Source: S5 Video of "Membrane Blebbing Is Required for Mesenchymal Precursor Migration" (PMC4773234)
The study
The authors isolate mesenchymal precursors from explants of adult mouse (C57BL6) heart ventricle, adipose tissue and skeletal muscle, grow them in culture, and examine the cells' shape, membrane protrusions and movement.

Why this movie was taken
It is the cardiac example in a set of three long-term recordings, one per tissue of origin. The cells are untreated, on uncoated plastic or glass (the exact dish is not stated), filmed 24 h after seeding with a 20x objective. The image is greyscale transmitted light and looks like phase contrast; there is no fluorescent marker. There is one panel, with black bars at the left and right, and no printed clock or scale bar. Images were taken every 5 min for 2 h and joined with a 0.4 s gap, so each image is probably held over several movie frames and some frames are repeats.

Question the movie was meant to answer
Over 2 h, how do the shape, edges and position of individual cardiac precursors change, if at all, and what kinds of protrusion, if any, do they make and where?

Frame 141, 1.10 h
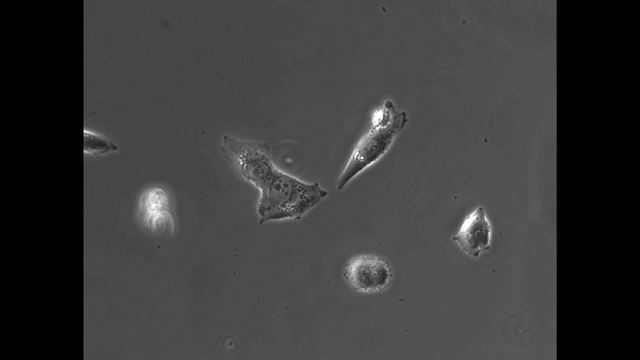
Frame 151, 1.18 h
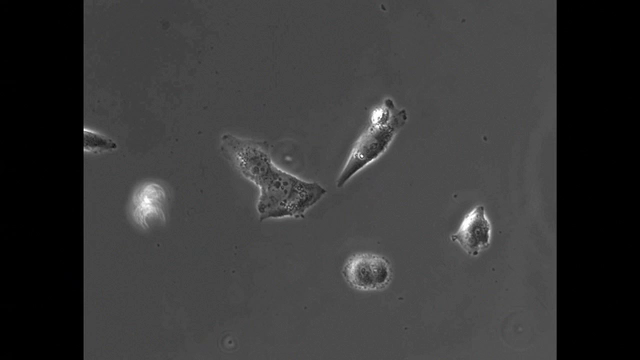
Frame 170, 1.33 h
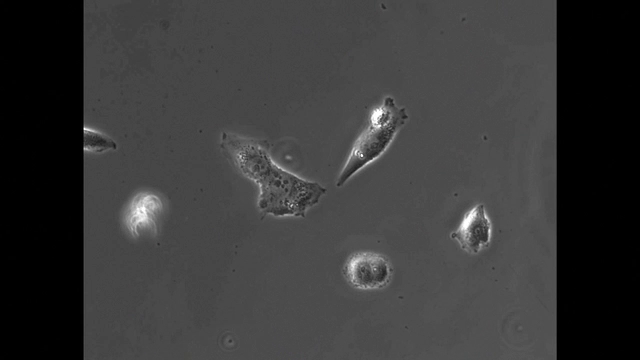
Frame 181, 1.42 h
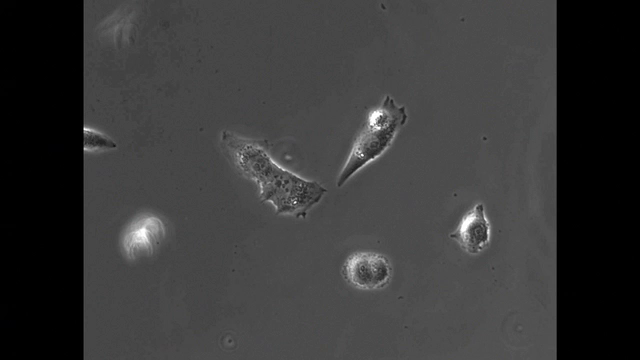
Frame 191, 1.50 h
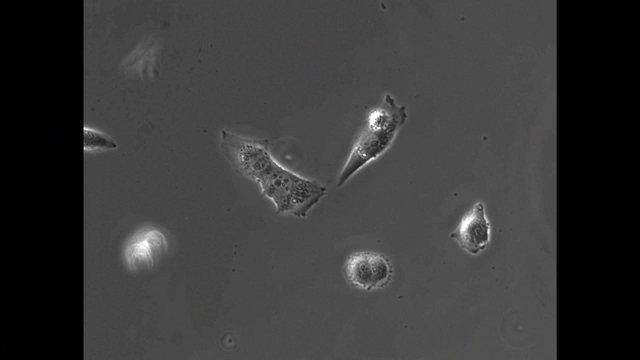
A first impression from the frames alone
Both settled bodies end nearer the host cell's centre, as if carried rearward. After landing, each passenger stays with its host, and its distance from the host's tip grows. On the spindle cell the body moves slightly tailward while the horns edge forward. On the broad cell the refractile loop shifts gradually inward from frame 211 to 255 while nearby debris barely moves. Established knowledge: retrograde actin flow carries surface-bound particles away from protruding edges. Inference: the passengers may report that flow and may be adherent to the host membrane rather than to the dish. Rolling, settling or a change in the passenger's own shape are alternatives.

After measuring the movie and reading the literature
Two landed bodies shift slightly inward
In one movie, 2 of 2 floating bodies that dropped onto the ends of heart-derived cells ended a few pixels nearer the cell nucleus, but the movie cannot tell whether the cell surface carried them, they were pushed or settled, or the cell moved.

The tests that would name a cause cannot be run here: there is no actin marker, no z information, no inert bead and no landing on an end facing another way. What follows is a description of two events in one movie.

Two floating bodies land on two adherent heart-derived cells and stay. A round refractile body is on the front of a spindle-shaped cell from frame 131. A translucent clump comes down on the tip of a broad cell between frames 208 and 215.

In 2 of 2 the body ends nearer the host nucleus. After field shifts were removed with five dish specks, the spindle body moves 4.1 px rearward in 30 minutes, then turns slightly forward, for a net 2.9 px. Speck choice matters by about 1 px: one speck left out gives about 3.3 and 2 px. The nucleus advances 5.3 px and supplies nearly two-thirds of the final approach, an advance already under way before the landing; in the first half hour, however, most of the approach is the body's own. On the broad cell the loop moves 4.4 px inward over the last three intervals, but the nucleus moves about 1.7 px the same way, leaving about 2.7 px of real approach. Slow cell features wander about 1 px, at worst 2.3 px. Distance to the broad cell's tip could not be measured.

Passive seating with host movement is my best account, at about even odds. A push from drifting medium is only a lead: the best of eight comparisons with a floating clump gives p = 0.03, none survives correction, and the host nuclei correlate with that clump just as strongly in the opposite sense. Surface flow is not excluded. It is weakened because inward was also the arrival direction in 2 of 2, and because 1 of 2 stopped and partly reversed. Against simple settling, the spindle body moves towards the presumably higher nuclear region.

Beads on 3T3 lamellipodia travel to the nucleus at 46.6 nm/s, roughly 25 times faster under an assumed pixel size. Astrocytes gather floating corpses before engulfing them. Beads on Dictyostelium stay put. Only the cell type would be new.

No body rides a cell in the three other movies opened; in S4, 0 of 1 floating bodies does. The source paper's passages, Figs 1 and 5 and S1 and S5 Figs do not report the event; Figs 2-4, 6 and S2-S4 were not opened.

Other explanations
1) Retrograde cortical flow carries the bodies, about 30%. For: 2 of 2 move inward from a protruding end. Against: in 2 of 2 inward is also the direction in which the body arrived; 1 of 2 stops and partly reverses; about 4 px in 30 min, which with an ASSUMED 0.6-0.95 um/px is about 0.1 um/min, some 25 times slower than bound beads on 3T3 lamellipodia. A large body on the slower lamella is not excluded.
2) Early uptake, or retraction of the host end, drawing the body in, about 15%. For: the broad-cell nucleus moves the same way as the loop. Against: no cup or internalisation is resolvable.
3) Tracking or field shift, under 5% as sole cause: movement survives registration, though speck choice changes it by about 1 px.
4) The loop is a host bleb or the clump changing shape: a bleb is unlikely because the floating clump vanishes from its path as the loop and veil appear; shape change remains open.
5) Bodies beside, not on, the host: not excluded without z; the spindle body's outline overlaps the host.

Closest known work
Nearest: PMC5299216, opened at passages. Coated beads bound to 3T3 lamellipodia move towards the nucleus at 46.6 nm/s with actin flow, and its introduction states the general rule for small bound objects. Differs: coated 1 um beads, labelled actin, inhibitors, much faster.
PMC3312890, opened at passages: astrocyte processes adhere to free-floating dead cells and gather them to the cell body, with proven engulfment. Differs: cell type, proof of uptake.
PMC12849310, opened at passages: surface beads on Dictyostelium do not follow cortical flow and stay stationary relative to the substratum on migrating cells; resembles the spindle body's late phase.
PMC6695441, abstract only: 21 normal tissue cell lines phagocytose.
Left as new: at most the cell type, in two events.

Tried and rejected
Field shift as sole cause: rejected. Thresholded bright area for the spindle body: discarded, merges with the host halo and jumps. Broad-cell tip template: discarded after image 20, correlation 0.3, jumps to the loop. Blob detection at image 25: discarded, illumination change. Drift correlation as proof: rejected, one of 8 comparisons and a non-specific level correlation. S4 as a repeat: rejected.

